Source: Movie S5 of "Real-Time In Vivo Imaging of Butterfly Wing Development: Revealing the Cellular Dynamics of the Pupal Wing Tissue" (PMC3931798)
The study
The authors lift the forewing of living pupae of the blue pansy butterfly, Junonia orithya, to expose the dorsal hindwing, and film the developing wing with bright-field, autofluorescence and fluorescent-dye imaging.

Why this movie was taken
It follows the wing epithelium with a dye, alongside the bright-field movies. The hindwing, exposed soon after pupation, was loaded for 30 min with CFSE (green), a dye that stays inside cells for days. No genetic change or drug treatment. Single panel, confocal, 10x objective, 488 nm excitation; about one image every 10 min. Each is one well-focused slice chosen from 11 taken 5 µm apart. Depth and intensity were reset every 50 time points (500 min), so brightness or focus may jump for technical reasons. Clock (h:min:s) at top left, intensity bar at right, no scale bar. Proximal is towards the top, distal towards the bottom. The paper's analysis centres on wing compartment M3; whether neighbouring CuA1 is also in view is unsure.

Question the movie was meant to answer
Do the wing epithelial cells change in distribution, size or form over the first days after pupation, and if so when and where?

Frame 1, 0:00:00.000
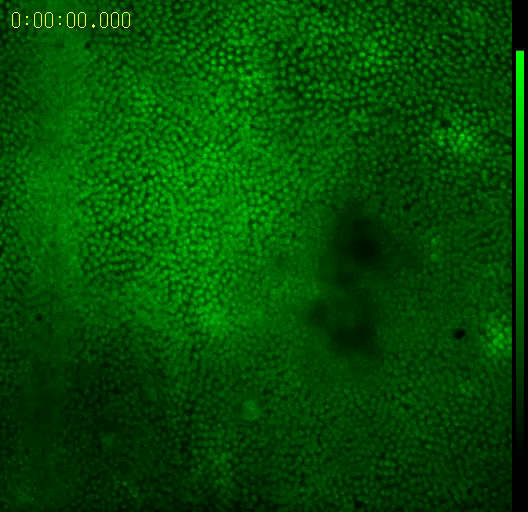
The hindwing at this stage is a living bag of two thin epithelial sheets, dorsal and ventral, with haemolymph, tracheae and haemocytes moving through the spaces and vein channels between them. In butterflies, from other work, the dorsal sheet starts as a layer of similar cells; some become scale precursors, which divide, enlarge and line up in rows running across the wing, while the rest stay as smaller supporting epithelial cells. CFSE enters cells, is cut by their esterases and binds their proteins, so it marks cell bodies rather than a cell type, and each division roughly halves it. The movie therefore asks when and where this sheet changes its packing, cell size or form.

Now the epithelium looks largely undifferentiated: dye-filled cells form a dense mosaic of similar small spots separated by darker gaps, with only short local alignments and no continuous scale rows or distinct large-cell class. Spots look coarser proximally and finer distally, perhaps a real density difference, though one focal slice through a curved wing could produce it. The smoother proximodistal strip along one side is probably a vein. The dark patch could be a prospective eyespot centre: in pupae of this species that spot resists CFSE, probably because of its cone-like shape and thick cuticle (PMC4481267). Poor loading elsewhere or tissue out of focus could look the same, and cell loss cannot be inferred from this frame.

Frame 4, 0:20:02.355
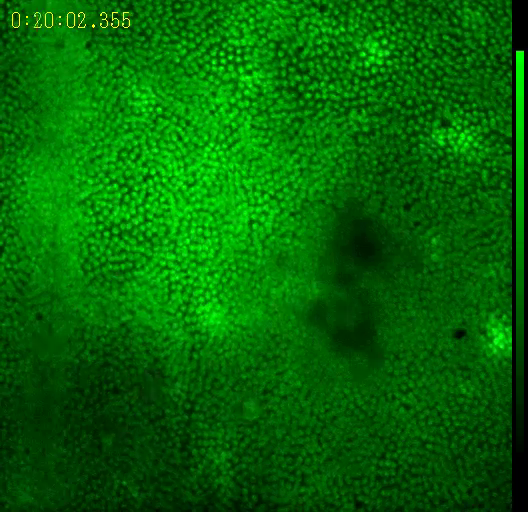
The epithelium holds its arrangement over these 20 minutes while its cells become brighter with CFSE. Individual cell bodies and short local alignments, such as the small stack of rows beside the probable vein, can be matched from start to end, with no clear division, cell loss or neighbour exchange. That stability fits a cohesive sheet held by cell junctions, whose patterning probably runs over hours rather than minutes.

The signal climbs in two steps over most of the tissue, including the probable vein strip. Division would dilute the dye, so it cannot explain a rise. Esterases are probably still unmasking dye taken up during loading, although a slight shift in focal depth or optical clarity could contribute, so I would not read it as cell growth. The dark patch keeps its place and outline, so it neither spreads like a wound nor fills in. One rounded, blurred body in the distal wing brightens less than its neighbours and so stands out less, perhaps a haemocyte or debris drifting out of the focal slice.

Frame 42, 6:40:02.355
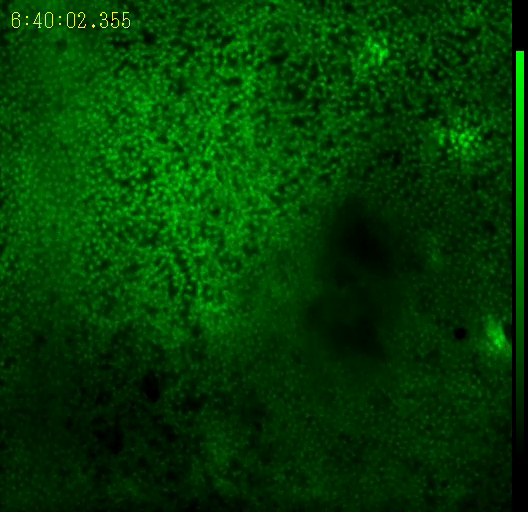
The epithelium is losing its even packing: over about six hours the regular mosaic breaks into smaller, less evenly spaced cell bodies, with dark gaps opening between clumps. The gaps open first and most strongly in the distal tissue on the vein side, already visible by 1:40, and then across the proximal and central wing, faint at 2:30 and clear by 4:30, where some join into short, curved furrows. Two pits, the larger about five cells in area, also open in that distal tissue between about 1:00 and 2:30 and then hold their places; they could be large spaces, or bodies or trapped bubbles lying over the cells. Bright cell clusters stay put, so cells are rearranging or changing shape locally rather than the whole wing sliding. Cells probably narrow or bunch together at this level: in forewings of this species at 6 h, columnar cells joined only at their apical ends seem to form clusters under a wavy cuticle, with large spaces between them more basally (PMC13255644). A sheet moving through the focal slice would also reveal such spaces, and stress or cell loss could look similar.

CFSE peaks around 0:40, holds until about 1:30, then falls broadly, as expected once esterase unmasking ends. Leakage, protein turnover and bleaching probably contribute; division could too, but I can follow no clear mitosis. No continuous scale rows have appeared.

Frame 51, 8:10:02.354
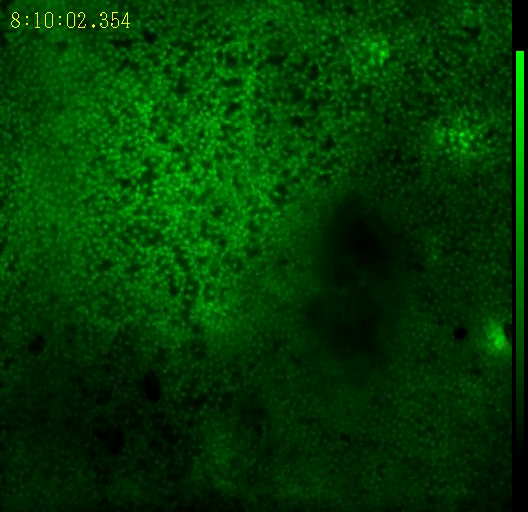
The epithelium keeps opening spaces between its cells, but more slowly than before: over these 90 minutes many proximal and central gaps become rounder and more distinct, with small cell bodies crowded around them, though their total area barely grows after about 7:20. Most gaps, the short central furrow and the bright clusters keep their places, so neighbouring cells seem to be pulling apart locally within a sheet that still holds together. This fits the earlier guess that cells are narrowing or bunching, leaving fluid-filled spaces between the clumps, but the movie cannot show their depth directly.

In the dimmer distal tissue, beside the probable vein, one pit deepens almost in place from a faint shadow into a distinct dark hole, roughly doubling in area and clearest from about 7:30. A widening space between cells, local cell loss or tissue dipping below the slice could each produce it. The fixed pit near the bright distal cluster does not grow, so holes are not spreading generally.

The bright clusters look dimmer and softer by 8:10, probably from a different focal slice rather than sudden dye loss. I see no traceable division and still no scale rows.

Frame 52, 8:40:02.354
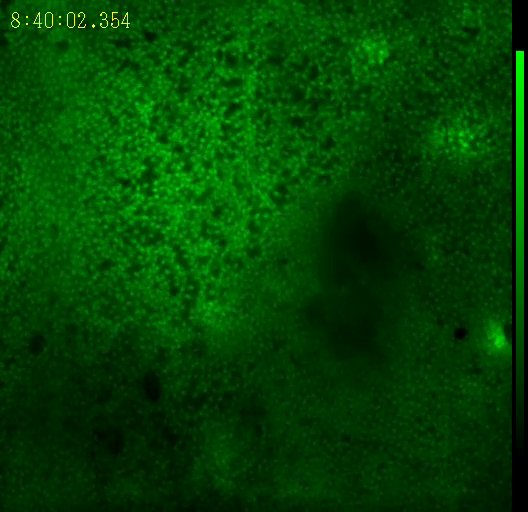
The epithelium keeps its arrangement over these 30 minutes, and I see no new rearrangement. The same proximal and central gaps sit between the same groups of cell bodies, and the bright clusters and distal pits stay in place. Junctions therefore still seem to hold the cells in one sheet, with the opened packing persisting and any further reshaping too slow to detect here.

The gaps look shallower, the short central furrow is less distinct, and the dim tissue is slightly brighter. Cells could be spreading back into the spaces, but gaps and pits soften together across the wing without their neighbours moving. The depth and intensity reset due at about 8:20 is the likelier cause, so I would not read this as gaps closing or CFSE rising.

The deepened pit beside the probable vein also becomes paler while keeping its outline, so its earlier darkening is weaker evidence for a widening hole or cell loss. Scale rows are still absent, and I can follow no division.

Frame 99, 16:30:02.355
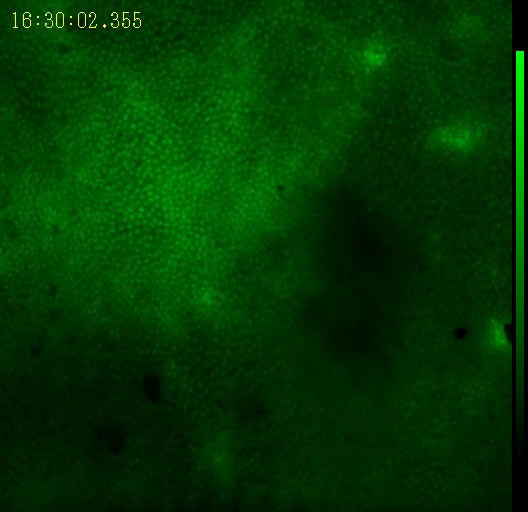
The epithelium regains an even packing: across the proximal and central wing, gaps shrink in place and cell bodies form a regular mosaic again. Closure starts on the proximal side near the dark patch by 10:00, leaves mainly central gaps at 12:30 and is almost complete by 13:50; later change is slight. No gap is seen to slide away, so cells probably spread at this level or regain contact within a cohesive sheet. A curved sheet drifting to a more apical slice could look the same, especially as small gaps remain at the proximal edge and in the distal centre.

The opening was therefore transient, and the softening I blamed on the 8:20 reset may partly have been early closure. Widespread cell loss now looks unlikely.

The two proximal bright clusters lose their speckle and become compact, perhaps as cells draw together or leave focus. CFSE dims gradually. The even spacing, with hints of short alignments, could precede scale-row patterning, but I see no continuous rows, distinct large cells or traceable division.

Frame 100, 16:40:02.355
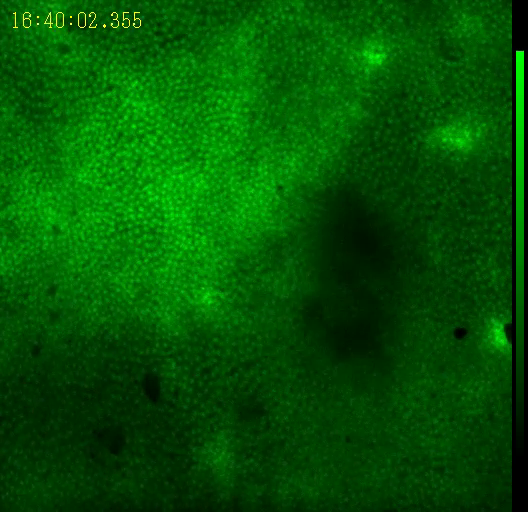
The epithelium keeps its closed, even packing over these 10 minutes, and I see no cell rearrangement. The whole wing brightens at once, including the probable vein and the dim distal tissue, while cell bodies, bright clusters and pits stay in place. Division can only dilute CFSE and the cells are no longer being loaded, so the depth and intensity reset due at 16:40 is the likely cause, not a change in the cells.

With the stronger signal, the proximal and central cells resolve as a dense mosaic of similar-sized bodies, in places forming short, slightly curved files. These could be early hints of alignment, but any tightly packed sheet produces such files locally, and none runs continuously across the wing. The large gaps do not reappear after the reset, which modestly supports real closure over focal drift, although the size of the depth change is unknown. I still see no distinct large-cell class that would mark scale precursors.

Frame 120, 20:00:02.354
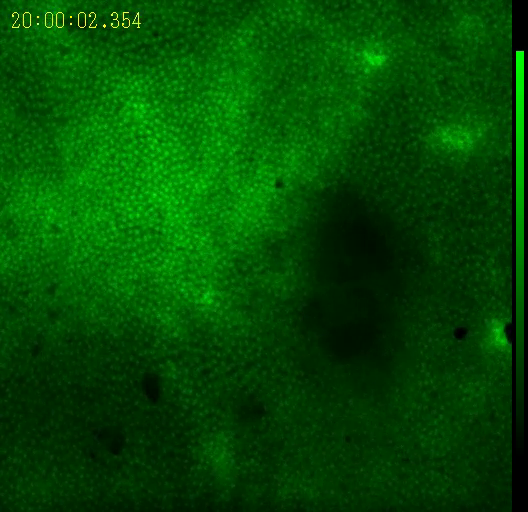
The epithelium is refining its packing rather than reorganising: over these 3 hours 20 minutes, the short, partly joined files of the proximal and central wing gradually resolve into rounder, more separate and evenly spaced cell bodies. The bright clusters and larger pits hold their places, so the change is local, within a cohesive sheet. Cells are probably evening out their contacts and rounding at this level, although a slow drift to a different depth within the cells could also separate the spots. The large gaps stay closed, which further supports the opening having been transient.

The files I noted as possible early alignment have become less obvious, so they now look more like chance packing than the start of scale rows. I see no distinct large-cell class or traceable division.

Beside the dark patch, one small pit darkens and widens, mainly after 18:20, and shifts slightly proximally. Local cell loss, a widening space or an unstained body entering the slice could each explain it. CFSE dims slowly in most tissue.

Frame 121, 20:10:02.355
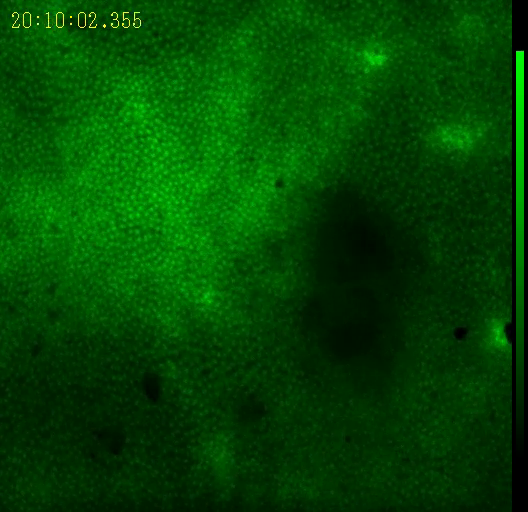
The epithelium did not visibly change over these 10 minutes: the evenly spaced cell bodies of the proximal and central wing keep their arrangement, and the bright clusters and larger pits stay in place. I see no division, cell loss or neighbour exchange, so the sheet is still cohesive and its refinement remains too slow to register between successive images.

Cell bodies look slightly softer and less separate across much of the wing, without their neighbours moving. Cells renewing contact would probably not do this so evenly within one interval, so a neighbouring focal slice is the likelier cause. That also means some of the crispness I read at 20:00 as cells rounding and separating may depend on depth.

The small pit beside the dark patch neither widens nor moves further, and looks marginally paler, so it shows no continuing local cell loss. No scale rows or distinct large-cell class have appeared.

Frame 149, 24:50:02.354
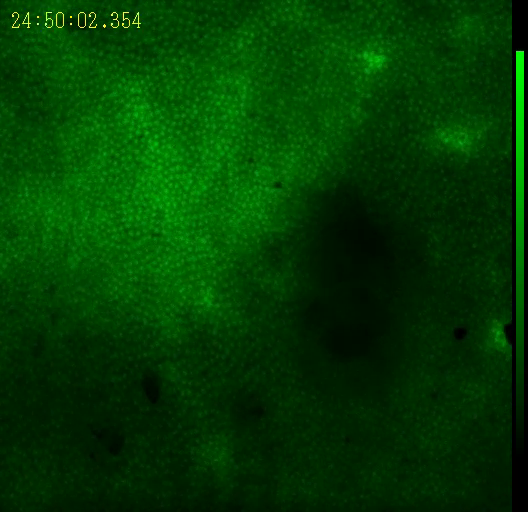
The epithelium is holding its even packing while its CFSE signal declines: over these 4 hours 40 minutes, the proximal and central cells remain a closed mosaic, and the bright clusters and larger distal pits stay in place. The large gaps of the first day do not return, so this looks like a stable phase for the sheet.

The dimming is gradual and shared by most tissue, more noticeable after about 22:30. A round of divisions could halve the dye, but I can follow no mitosis or paired daughters, so bleaching, leakage and protein turnover are probably enough. Cell bodies look slightly finer and less contrasted by the end; cells may be narrowing at this level, but weaker signal or focal drift could do the same.

The small pit beside the dark patch stays open in place: it widens a little around 22:40 and is somewhat smaller again by 24:50, without closing. That argues against progressive cell loss there, and the fluctuation could come from neighbours shifting around it or from small changes of focus. Short oblique files persist in the distal centre, but no continuous scale rows or distinct large-cell class has appeared.

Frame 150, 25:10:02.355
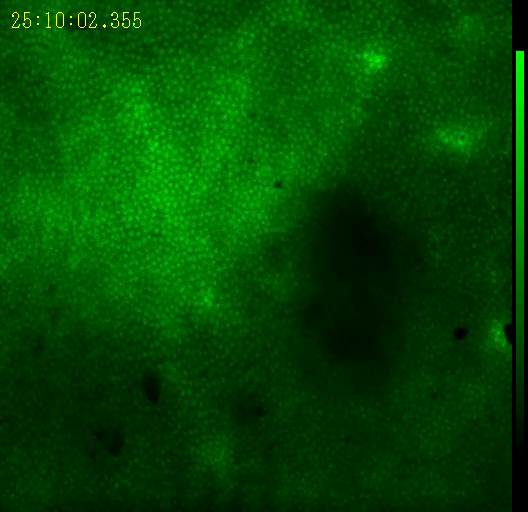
The epithelium keeps its closed, even packing over these 20 minutes, and I see no rearrangement, division or cell loss. The CFSE signal rises together across the proximal and central wing, the probable vein and the dim distal tissue, while the bright clusters and distal pits stay put. Cells cannot gain dye now that loading is over, so the depth and intensity reset due at about 25:00 is the likely cause.

Proximal and central cell bodies now look slightly larger and more distinct, without their neighbours moving. My earlier suggestion that cells were narrowing by 24:50 is therefore weaker: drifting focus and fading signal probably explain much of that finer look. The short oblique files in the distal centre also soften, so they too depend partly on depth.

The small pit beside the dark patch keeps its size and place, with no further opening. About a day into the movie, the cells still look like one similar-sized population, without continuous scale rows.

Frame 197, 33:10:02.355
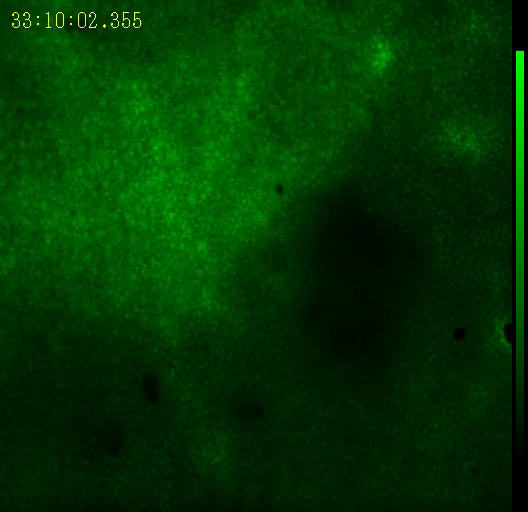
The epithelium is leaving its stable, evenly packed phase: over these eight hours the regular mosaic of similar round cell bodies gives way to a finer, uneven texture. The mosaic holds until about 28:00, becomes patchy by 29:10, and by 33:10 the proximal and central wing shows irregular grains and small dark gaps, with few cells traceable from the start. The large distal pits and the bright clusters stay in place, so the sheet has not slid as a whole. Cells are probably changing shape or height out of step, perhaps as scale precursors and supporting cells begin to differ. The first hint of order is beside the probable vein, where from about 31:40 grains begin to repeat along the proximodistal axis at roughly two and a half cell spacings, too faint to call rows; I see no distinct large-cell class. Focal drift with a fading signal could also blur a mosaic that is still intact.

CFSE falls gradually across most tissue. In the related Junonia coenia, hindwing nuclei filmed from 24 to 40 h after pupation show precursors dividing into scale and socket cells (PMC11925400), so asynchronous divisions are a plausible cause of the disrupted packing; I can trace none here, and bleaching and leakage suffice for the dimming. The two proximal clusters become looser and grainier, reversing their earlier compaction. The pit beside the dark patch fluctuates and becomes modestly larger than at the start.

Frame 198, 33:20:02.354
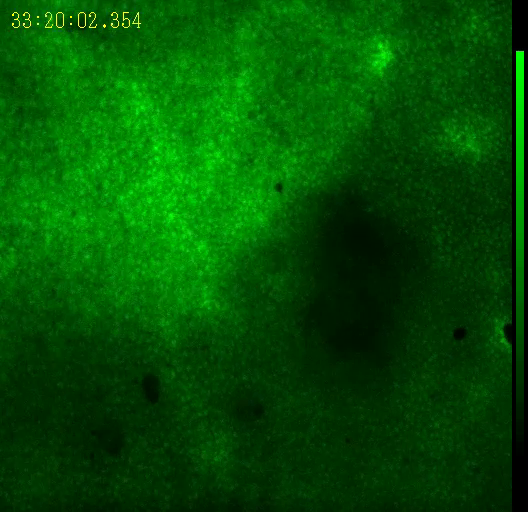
The epithelium shows no clear cell rearrangement over these 10 minutes. CFSE brightens at once across the proximal and central wing, both proximal clusters and the dim distal tissue, while the clusters and larger pits stay in place. Cells cannot gain dye this long after loading, so the depth and intensity reset due at 33:20 is the likely cause.

The stronger signal is still a useful test: the proximal and central cells do not resolve back into the regular mosaic of round bodies seen before 28:00, but remain uneven, slightly soft grains. Fading dye alone therefore explains the lost mosaic less well, and a real change in cell shape or height gains modest support, although the new slice may still miss the level where packing is regular.

The small pit beside the dark patch looks slightly smaller, probably from the new depth rather than closure. The faint repeat beside the probable vein survives the reset, but no clear scale rows, distinct large-cell class or traceable division has appeared.

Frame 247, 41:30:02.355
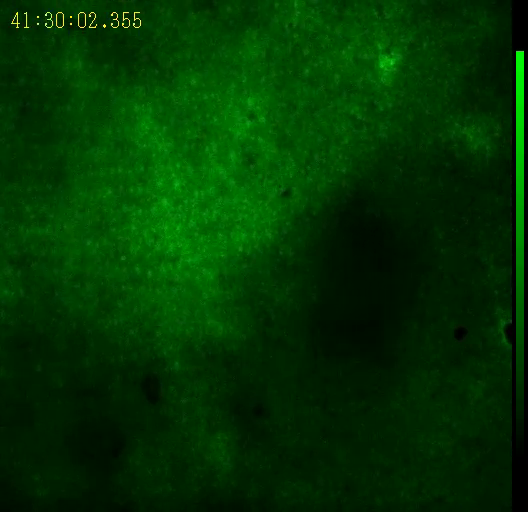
The epithelium now shows its first convincing sign of scale-row patterning: in the proximal and central wing, on the side away from the dark patch, cell bodies line up in parallel files running across the wing. The files strengthen beside the probable vein first, reach the central wing by about 34:40, are strongest at about 38:00 to 39:40 and persist to 41:30 despite weakening CFSE. Their shared direction and regular spacing, about two and a half cell spacings from one file to the next, fit rows of scale precursors among supporting cells better than chance packing, and the uneven texture after 28:00 may have been the lead-up. I cannot tell whether cells moved into line or aligned cells became distinguishable as they changed height, and no distinct large-cell class or division is traceable. Rows are not evident distally, where dim signal could hide them.

From about 36:00 the sheet deforms: the central tissue slides distally by about two to three cell spacings, the proximal cluster beside the dark patch by less than one, and the distal tissue hardly at all, so the wing between centre and distal cluster shortens by roughly 6%. Several distal pits stay fixed, as does the nearby distal tissue, so my use of them as proof that the sheet had not slid was too strong.

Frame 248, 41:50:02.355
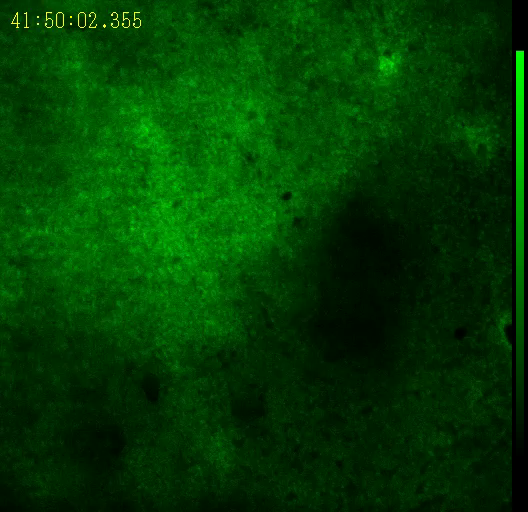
The epithelium probably did not reorganise in these 20 minutes; we are more likely seeing the same tissue at a slightly different level. The depth and intensity reset was due at about 41:40, and CFSE brightens in the proximal and central wing while the proximal clusters and most larger pits keep their places.

At this level the tissue away from the dark patch looks more mottled and finer-grained, but the cross-wing files remain in it with the same spacing and about the same strength as before. That they survive a change of depth and gain is good support for real rows of cells rather than a pattern of one focal slice. Scale-precursor bodies probably make the rows and supporting cells or cell processes the mesh between them, though the movie cannot assign either.

Small dark holes now dot the distal tissue, one appears beside the pit next to the dark patch, and a central distal pit looks broader. These are probably spaces or unstained bodies brought into focus, not sudden cell loss; their persistence will be the test.

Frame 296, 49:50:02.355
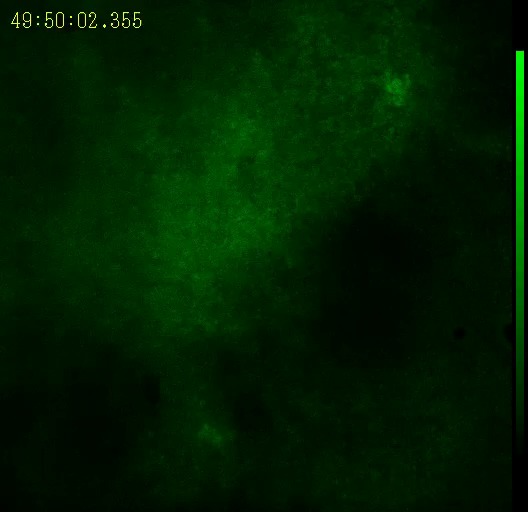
The wing is now contracting as well as patterning. From 42:50 the proximal and central tissue is caught displaced toward the dark-patch side in single images, at 42:50, 44:50 and then near-hourly to 49:50, by roughly half to nearly two cell spacings, and is back by the next image. The displacement is largest near the probable vein and small distally, and the fixed pits do not move, so the tissue itself is pulsing rather than the pupa or stage. Slow, repeated contractions are known in this species; in another butterfly they run at one to two per hour at similar ages (PMC8320941). Images ten minutes apart cannot give the true rate.

The cross-wing files persist at first, and by 44:30 to 45:50 many cells stand out as separate bright spots on a dimmer background, which could be scale precursors beginning to differ from supporting cells. The files weaken from about 44:30 and are untraceable by 46:30, probably through loss of focus and low CFSE rather than because cells left the rows.

The sheet keeps shortening: the proximal cluster beside the dark patch shifts distally by about two and a half cell spacings while the distal bright cluster moves about one and a half proximally, closing the distance between centre and distal cluster by a further 7%. The pit beside the dark patch is lost after about 43:10 and the small distal holes by 44:30, which argues against lasting cell loss. Fading is strong away from the dark patch, so focus or curvature probably adds to dye loss.

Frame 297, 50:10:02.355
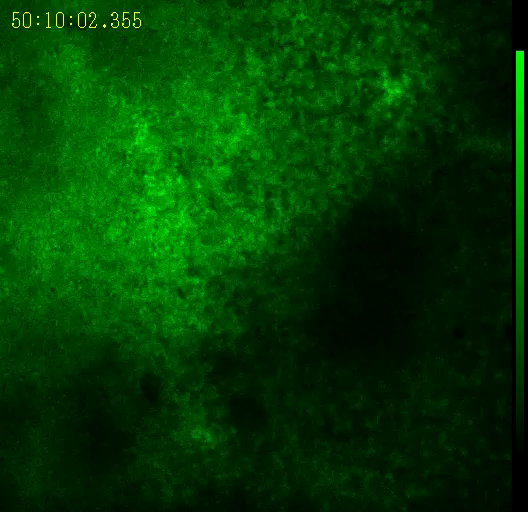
The epithelium probably did not reorganise in these 20 minutes. Its proximal and central tissue moves back by one to nearly two cell spacings, away from the dark-patch side, because the 49:50 image caught it in one of its brief contractions; the distal tissue moves less and the fixed pits hardly at all.

The depth and intensity reset due at 50:00 has also brought cells back into view, since they cannot gain CFSE this late. The brightening is uneven, greatest in the proximal and central tissue away from the dark patch, which had been among the dimmest. Higher gain alone would not favour one region like this, so the slice probably now cuts a different level of a curved or folded sheet. Those cells still held dye at 49:50, and focus contributed to their fading.

At this level the cells form a coarse mottled mesh with small dark spaces and no cross-wing files. The files were already untraceable before the reset, so their absence says more about the level in focus than about rows being dismantled. Scale precursors still cannot be told from supporting cells, and I can trace no division.

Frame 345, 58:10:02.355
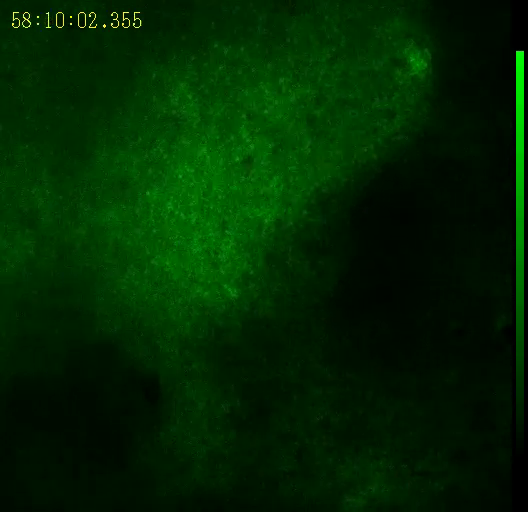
The epithelium is shifting as a connected sheet while it continues to contract. The proximal cluster beside the dark patch, a bright central patch and the distal cluster all move proximally and toward the dark-patch side, most clearly in the proximal direction after about 54:10. The central patch travels about four cell spacings each way, the proximal cluster and distal tissue about two and a half to three, so the tissue also deforms and regains some of the length it had lost between centre and distal cluster. On top of this drift, brief sideways displacements recur near-hourly, clearest at 51:00, 52:00, 54:00, 55:00 and 58:00, undone by the next image; the last goes the opposite way, away from the dark patch. Because displacement differs by region and the fixed pits do not follow, movement of the whole pupa is unlikely. Contraction within the wing probably drives the pulses; in related butterflies the sheet also moves toward the wing base as its periphery is adjusted (PMC8320941), which may contribute to the drift.

The coarse cell mesh gives way to fine specks on a diffuse background, with a few small dark holes, and no rows are visible. By 58:10 some specks stand out as small, discrete bright spots; scale precursors may be sending out projections, though fading CFSE and focal drift could produce some of this look. The distal cluster fades as tissue farther distally brightens, suggesting a changing focal slice rather than local cell death.

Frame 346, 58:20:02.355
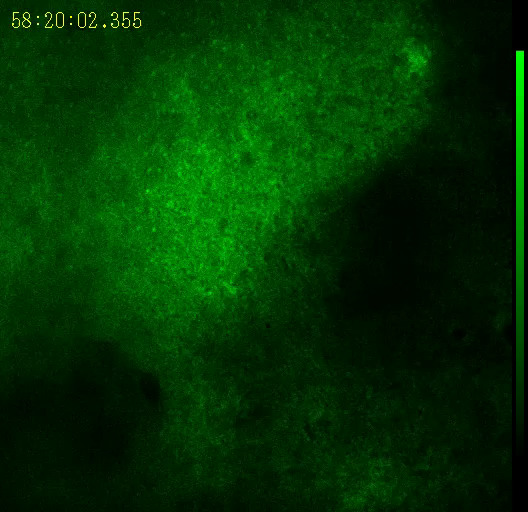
The epithelium shows no clear rearrangement over these 10 minutes. CFSE brightens at once across the proximal, central and distal tissue, which fits the depth and intensity reset due at 58:20, since cells cannot gain dye this long after loading. The proximal cluster, the bright central patch and several single bright spots keep their places to within a fraction of a cell spacing. The sheet therefore stays where its earlier shift had carried it, which favours real movement over a focus effect.

At this level the diffuse background turns into a denser, somewhat coarser mottling, and higher gain adds grain. Several of the small bright spots seen at 58:10 are nevertheless still there, so they are real dye-filled bodies rather than noise. That keeps alive the suggestion that scale precursors are starting to send out projections, although no rod shape or row can be seen yet.

The small central holes soften in place while several distal ones sharpen, as expected if the slice now cuts a different level, so neither closure nor cell loss is indicated. Rows, a distinct large-cell class and division remain untraceable.

